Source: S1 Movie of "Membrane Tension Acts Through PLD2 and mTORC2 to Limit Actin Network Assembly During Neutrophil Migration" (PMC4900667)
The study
The authors use neutrophil-like differentiated HL-60 cells (a human cell line) to ask how tension in the plasma membrane and actin-based protrusion influence each other. They change membrane tension, for example by hypo-osmotic shock or by stretching the substrate, and measure it by pulling membrane tethers with an atomic force microscope.

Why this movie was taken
It accompanies the set-up of the hypo-osmotic shock, a way to stretch the membrane through water influx. Water is added to the medium to lower its osmolarity from 280 to 140 and 70 mOsm. The image is a single greyscale transmitted-light view with a shadowed relief look (probably DIC); no fluorescent marker is shown. No knockdown is mentioned for these cells. Whether chemoattractant (fMLP) is present, and the exact times of water addition, are not stated in the caption. The printed clock is in minutes:seconds, from 00:00 to 26:30. Scale bar 10 µm.

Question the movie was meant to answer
How, if at all, do the shape and polarity of the cells respond to each reduction in osmolarity?

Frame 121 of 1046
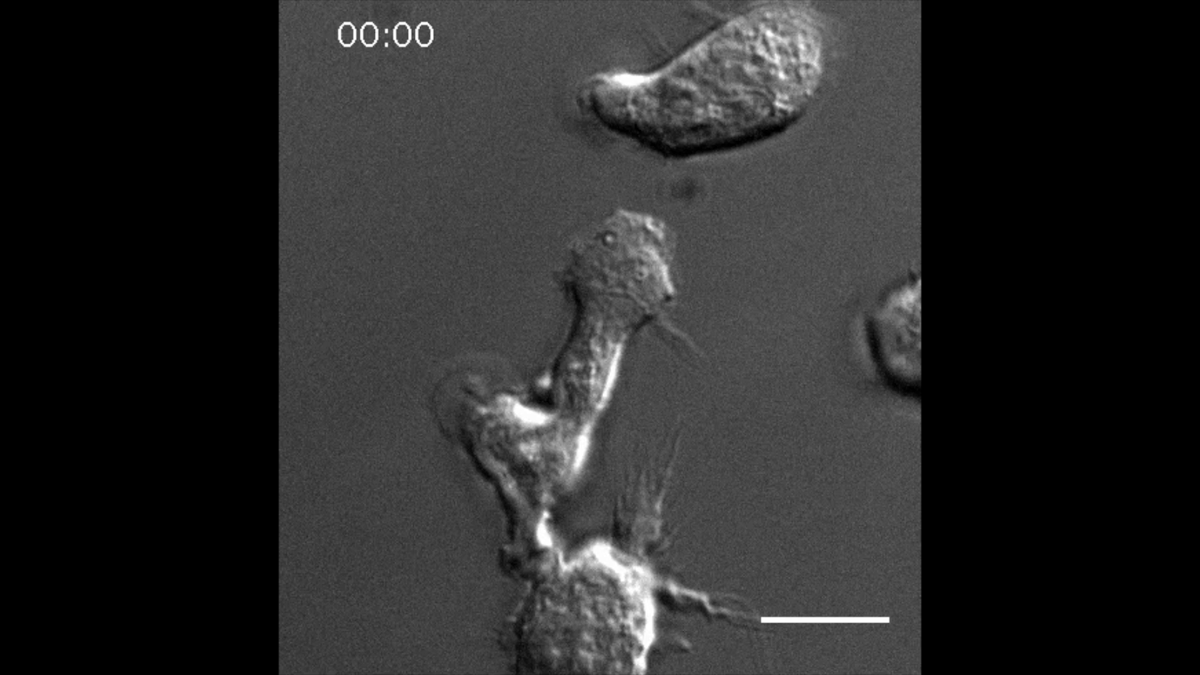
These neutrophil-like HL-60 cells are polarised and spread, probably still in 280 mOsm medium, since the clock reads zero. In such cells, Rac-driven, Arp2/3-branched actin pushes out a thin, organelle-poor leading edge, while RhoA and myosin II contract the sides and rear. Other work suggests that plasma membrane tension links these ends: protrusion stretches the membrane, and the raised tension restrains actin assembly elsewhere, favouring one dominant front. Diluting the medium will drive water inward, swelling the cell, unfolding its membrane reserves and probably raising tension once that slack is used. The test is whether fronts and polarity survive each step, and whether the cells recover by shedding ions and water.

The central cell, or two touching cells, shows the starting architecture: a flat, ruffled fan at the end of a narrow, thick stalk, and a second, very thin sheet at the other arm, so protrusion is not obviously confined to one site. The upper neighbour is elongated, with a broad granular body tapering to a narrow end. The lower cell has a rounder body but extends spiky processes. Fine threads near several cells are probably retraction fibres or filopodia; a still frame cannot separate them, nor show which way any cell is moving.

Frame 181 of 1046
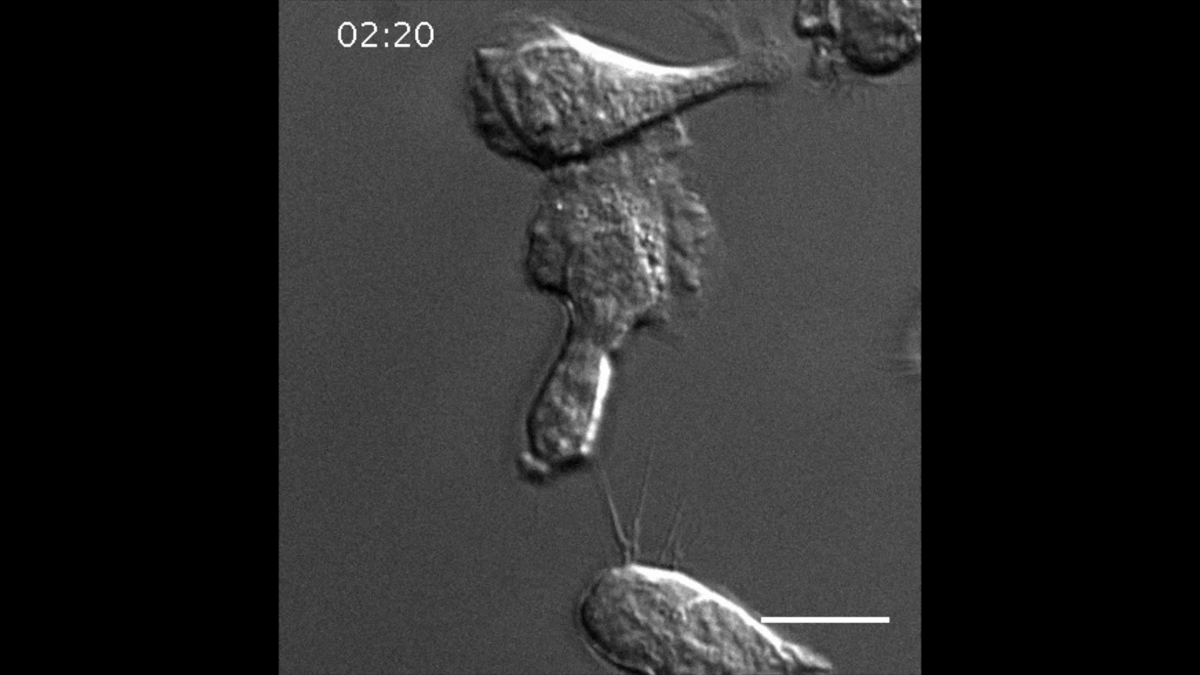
These cells are migrating vigorously with intact polarity, and none visibly swells or loses its front, so this looks like the baseline before dilution. The central structure resolves into one cell with a dominant front. Its fan widens toward the upper neighbour while the competing side arm withdraws by 00:40. The stalk's end then lets go near the lower cell between about 01:30 and 01:50 and shortens by several micrometres, as granular cytoplasm moves into the fan. Myosin II contraction probably drives this rear release while branched actin advances the front. The loss of the second arm fits front competition, though tension was not measured here.

The upper cell starts ruffling at its narrow end, which broadens as the cell body flows into it. The formerly broad end thins into a tail, so narrowness there did not mark the rear. The lower cell spreads by 01:50, then elongates and pulls away; its remaining straight threads are now probably retraction fibres still anchored to the substrate.

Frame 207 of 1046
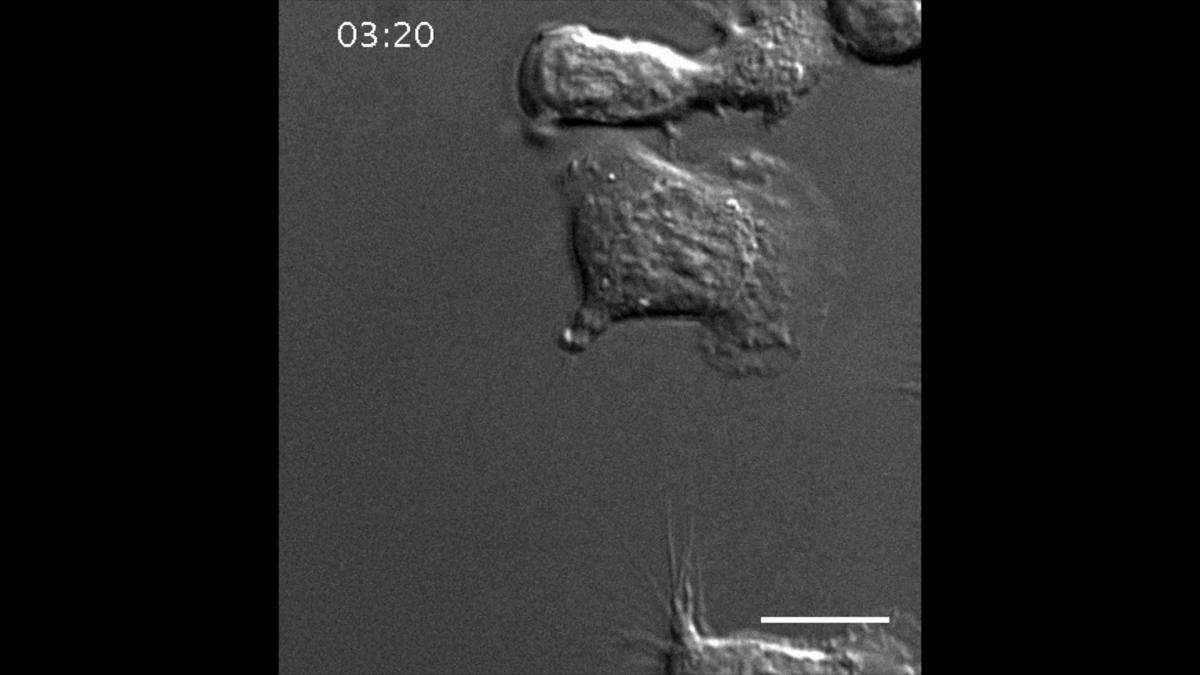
The cells are turning their fronts while keeping polarity, which still looks like undisturbed migration rather than an osmotic response. The central cell's leading edge shifts by roughly a right angle. A thin sheet appears on its flank by about 02:40, advances some 10 µm by 03:20 and stays nearly free of granules, as expected for branched-actin protrusion. The stalk collapses at the same time, fastest until 02:50, leaving a small knob as its contents enter the widening body. Myosin II contraction probably drives this retraction, and the cell draws away from its upper neighbour, perhaps through contact-induced repolarisation. Its larger outline reflects flattening and spreading; volume cannot be judged here.

The upper cell appears to reverse again: its broad end rounds up and retracts while granular cytoplasm fills the former tail, which ruffles and broadens. Front and rear are therefore readily interchangeable even before any obvious swelling. The lower cell keeps moving away, with its rear still tethered by probable retraction fibres.

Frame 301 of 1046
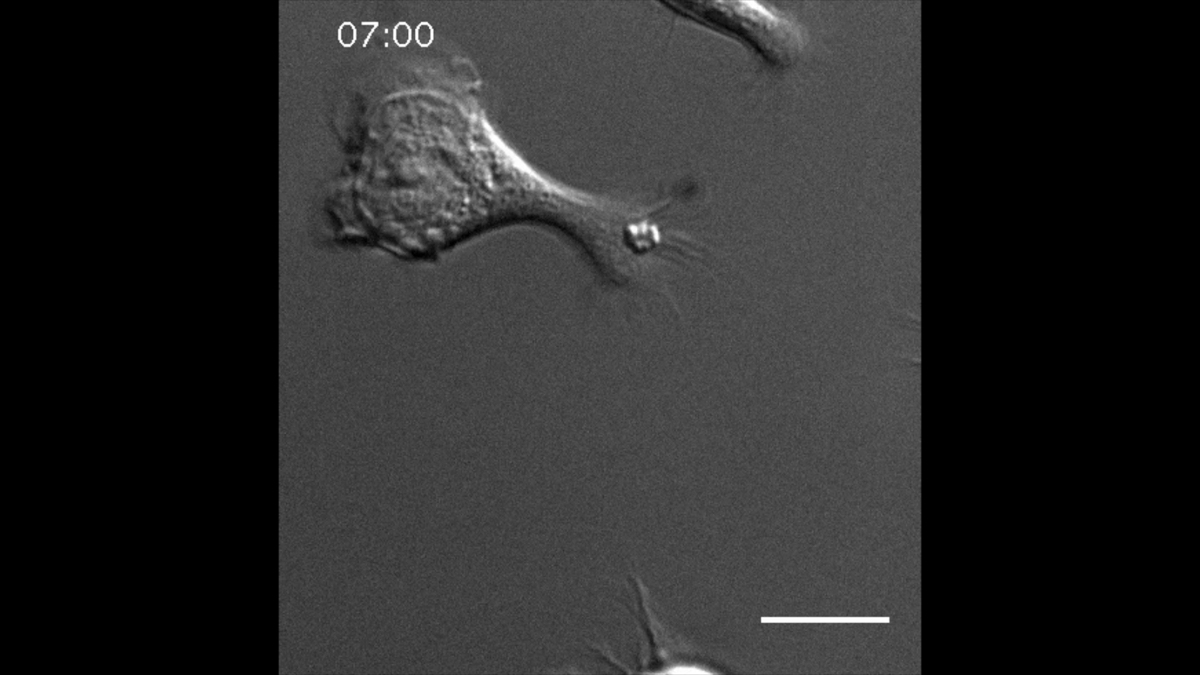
The central cell has abandoned its newest front and rebuilt polarity in nearly the opposite direction. Its broad lamella collapses by 03:50, and by 04:30 the cell is compact, with the former front heaped into a thick crest. Branched actin there was probably disassembling while actomyosin pulled the edge in. By 05:00 a thin sheet emerges at the opposite end; it becomes a broad ruffled fan by 06:20, and the granular body follows it. The old front shrinks to a crumpled knot on the tail, probably folded membrane and residual cortex, with retraction fibres behind. The tail has stretched by 07:00, so the front is outpacing rear release.

The upper and lower cells also become more compact around 04:30, the lower one losing its spread margin. The upper cell then reverses too, ruffling at its other end by 05:10 and drawing its new tail away until 07:00. Near-synchrony can therefore arise at baseline, perhaps because the touching upper and central cells repolarise each other. The background stays steady throughout, so nothing suggests that water was added. The central cell regains a dominant front within about a minute, without lasting rounding; its volume cannot be judged.

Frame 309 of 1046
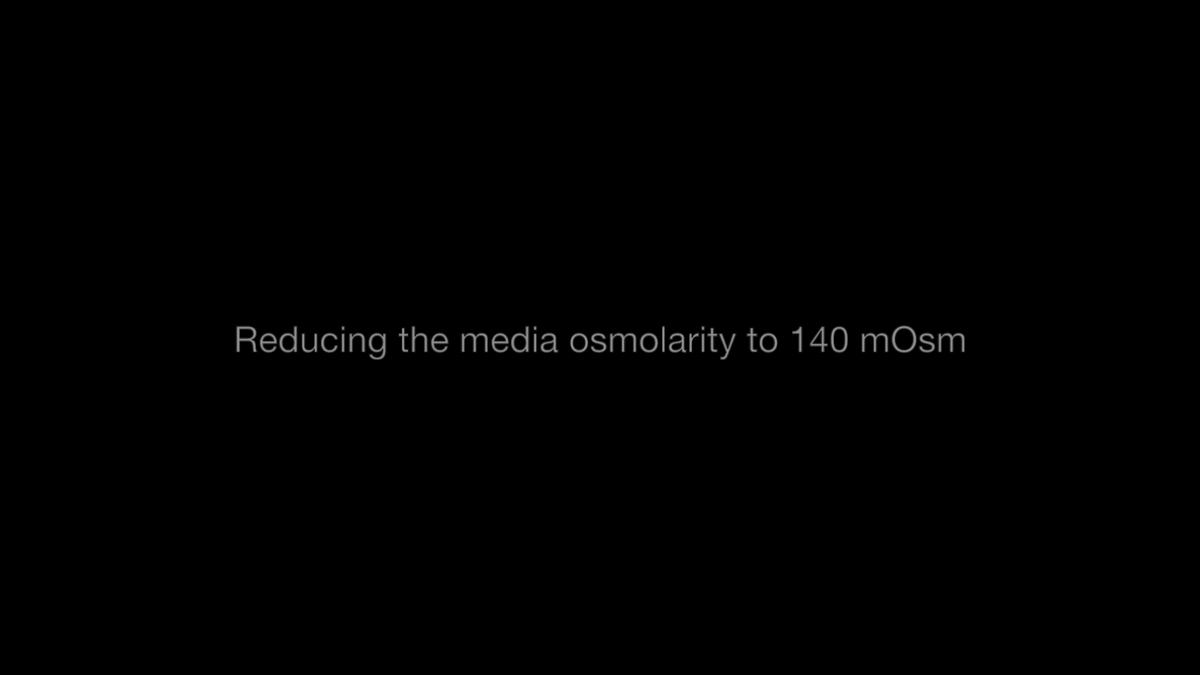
The cells are about to be followed through their first osmotic challenge: the title card announces the reduction to 140 mOsm straight after 07:00, with no cells in view, so no response can be read yet. The card does not fix the moment water was added. The reversals, front collapses and rebuilding up to 07:00 were most likely spontaneous behaviour at 280 mOsm, and a brief loss of a front in one cell will not by itself count as an osmotic effect.

Halving the osmolarity should draw water in within seconds to a minute or so; a perfect osmometer would nearly double its water volume. The central cell enters this step, as last seen, with a broad ruffled front, a long tail and a crumpled knot at its rear. Those ruffles and folds are probably membrane reserve that can buffer tension at first. Smoothing of ruffles, rounding and a stalled front in all cells together would point to the shock; in other cells, volume recovery by ion loss takes minutes.

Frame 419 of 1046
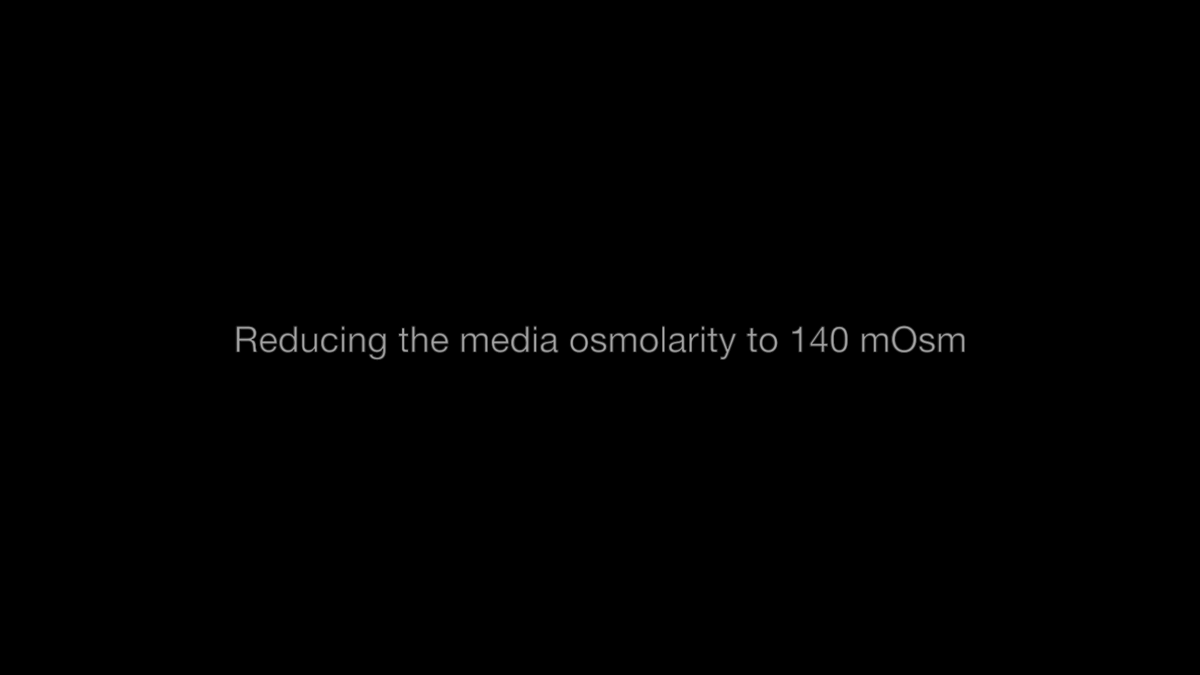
The cells stay out of view behind the 140 mOsm announcement, so this interval shows nothing about swelling, protrusion or polarity. The card's length is not experimental time either: the first clock reading after it will show how long the cells went unobserved after 07:00.

That gap matters because water probably crosses the membrane within seconds to a minute or so of dilution, while regulatory volume decrease, in other cells, takes minutes. If the clock resumes near 07:00, the early swelling and any stall of the fronts should be visible. If it resumes much later, polarised cells could mean either that they never lost their fronts or that they had already recovered.

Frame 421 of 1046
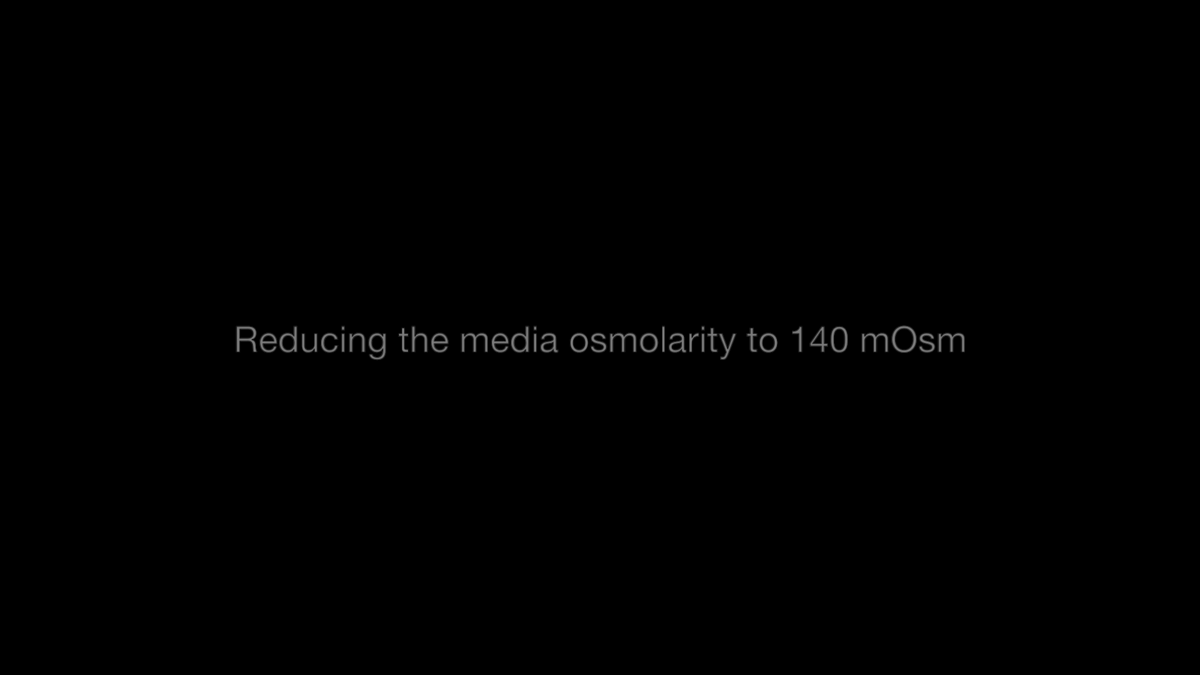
The cells remain out of view while the 140 mOsm announcement fades, so this interval adds nothing about their swelling, membrane tension or polarity. Their last known state is still that of 07:00, when the central cell had a broad ruffled front and a long, knotted tail.

When the cells return, the most informative comparison will be between the central cell and its neighbours. Water influx should act on all of them together, whereas the earlier front reversals were mostly a matter of individual cells. Shared rounding or loss of ruffles would therefore suggest that swelling has used up membrane folds. Persisting thin, ruffled fronts would suggest that membrane reserve, or volume recovery already under way, lets actin assembly continue at half the normal osmolarity.

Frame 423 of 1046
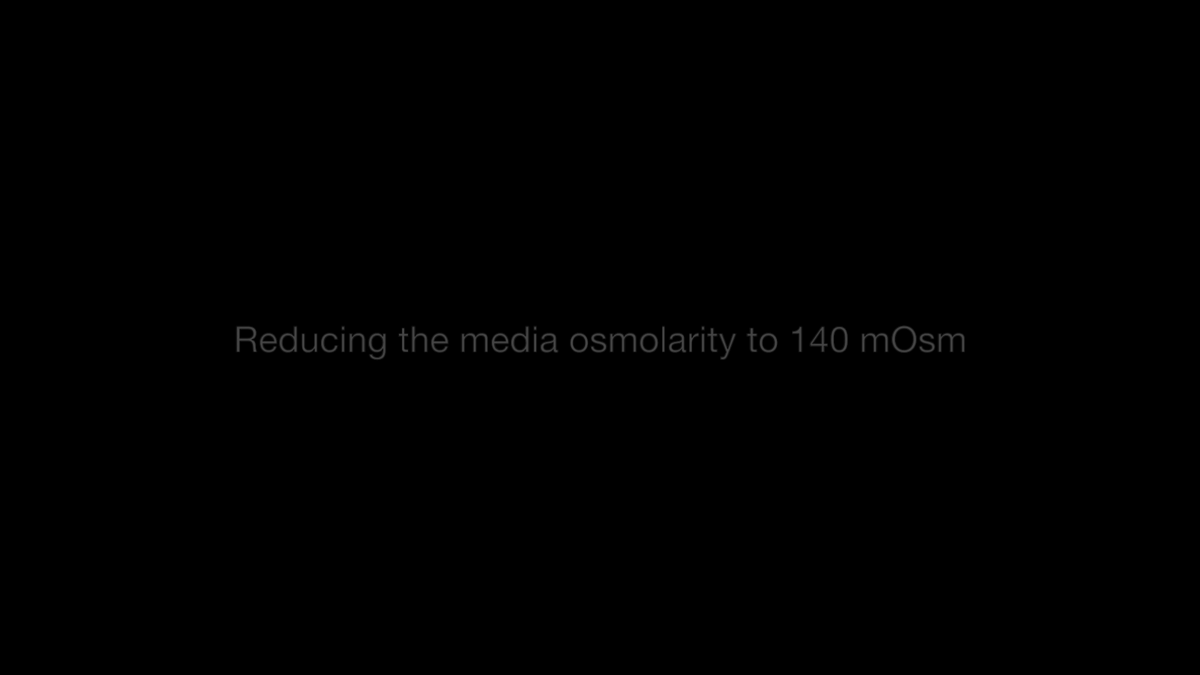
The cells are still hidden behind the fading 140 mOsm announcement, so this interval gives no new evidence about swelling, protrusion or polarity, and no clock reading to show how long they have gone unobserved since 07:00.

One caution for reading the cells when they return: water influx raises volume first, and membrane tension follows only as far as folds, ruffles and the membrane's attachment to the cortex fail to absorb the change. A cell that looks fuller but keeps a ruffled front would therefore not show that its tension is unchanged, and a smoother cell would only suggest that it has risen. This transmitted-light view reports shape and movement; tension itself needs a measurement such as tether pulling.

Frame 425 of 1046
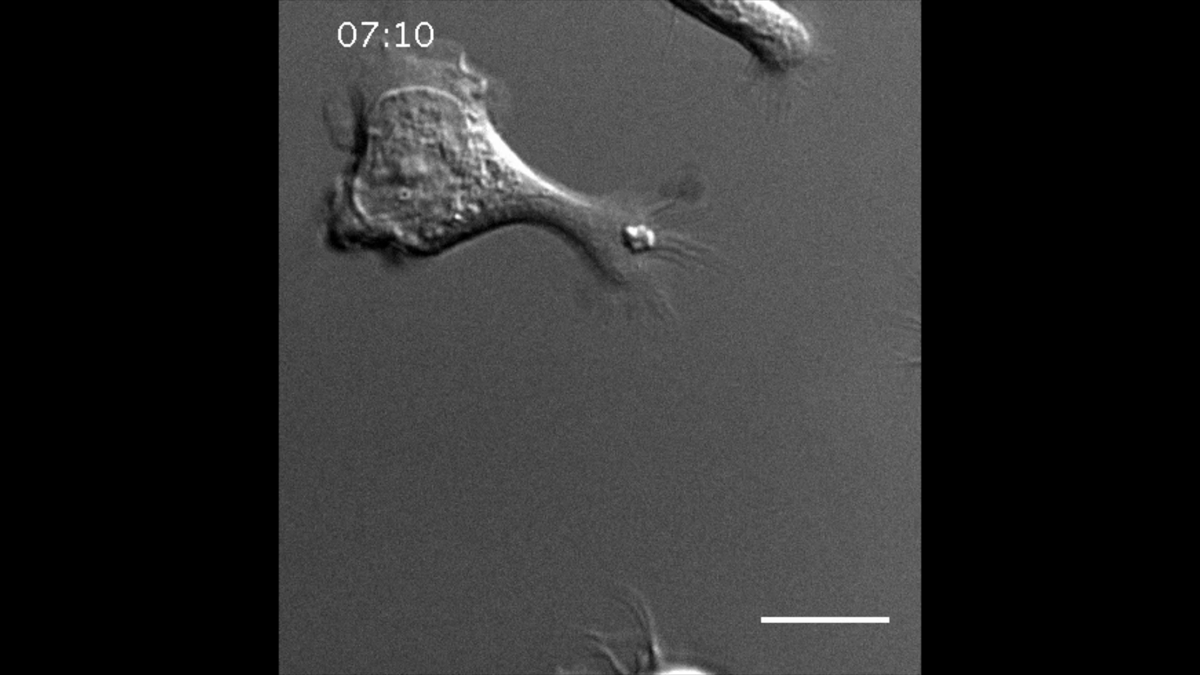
The central cell is still fully polarised at the start of the 140 mOsm period. The clock reads 07:10, and the background has brightened abruptly after seven steady minutes, as expected if water was added in the unseen 10 seconds. The early osmotic response should therefore be visible from here. A thin, granule-poor sheet with folded ruffles still borders the front. Behind it runs a sharp, smooth curve, perhaps the edge of the nucleus, and the tail remains drawn out, with its compact knot and retraction fibres attached.

Neither rounding nor loss of the front is evident. Either little water has entered yet, or the ruffles and knot, probably folded membrane, are still absorbing the added volume. A faint loop beside the front could be an out-of-focus ruffle or an early bleb; one view cannot decide.

The upper cell shows only its granular, rounded rear end with fine fibres, which has stopped withdrawing since 07:00. The lower cell has almost left the field, so the comparison between neighbours I proposed will be limited.

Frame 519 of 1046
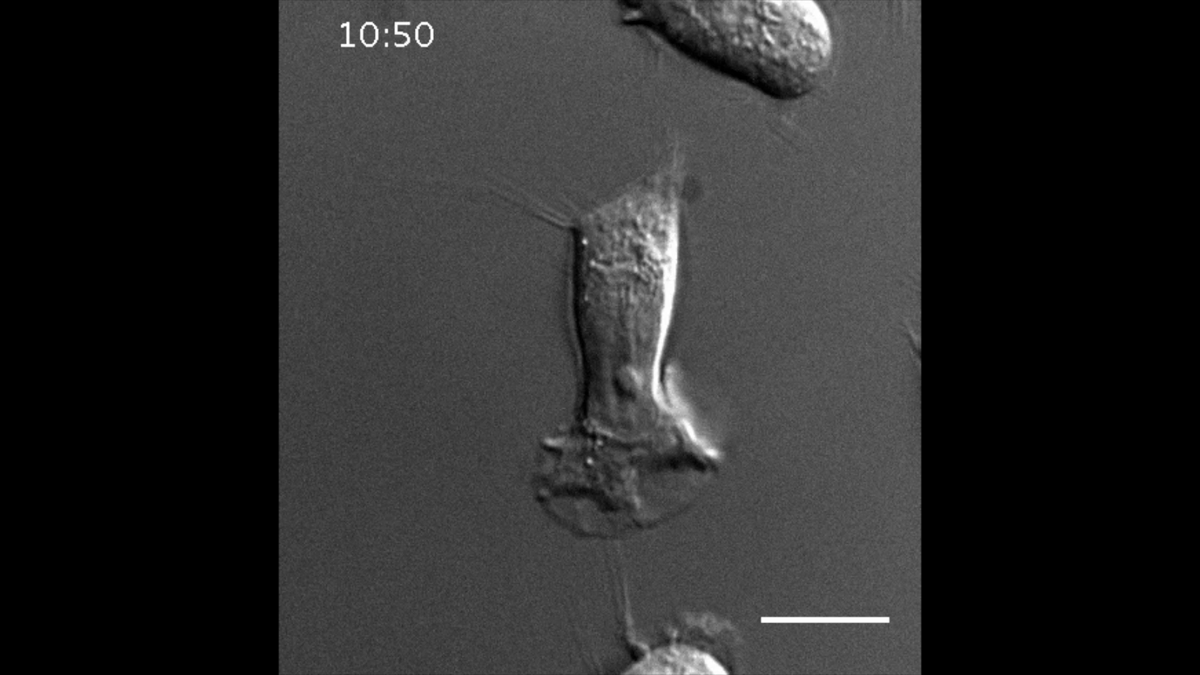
The cells respond together to the first dilution and then repolarise, so halved osmolarity disturbs polarity without abolishing it. By 07:40 the central cell has lost most ruffles and its rear knot. Its wrinkled body has smoothed and the probable nucleus stands out, consistent with swelling that unfolds stored membrane. The front collapses by 08:20, bearing between 07:50 and 08:10 a smooth, round, bleb-like bulge about 2.5 µm across, while the former tail spreads into a new sheet. The upper cell turns round in the same minute: its tail end, withdrawing until 07:00, fills with granular cytoplasm and advances nearly 5 µm by 08:20 behind a spiky fringe. The lower cell's visible edge becomes a broad, smooth cap. Probably a brief rise in tension or pressure disrupts existing fronts, although both cells also reversed at baseline.

Front competition soon resumes. By 09:40 two opposite fronts stretch the central cell to about 30 µm. Only the one facing the lower cell remains at 10:50, as a ruffled fan about 15 µm wide; the other end has become a rear with retraction fibres, probably pulled in by actomyosin. The upper cell withdraws again after 09:00, and the lower cell regains a ruffle by 10:00. Volume recovery cannot be judged.

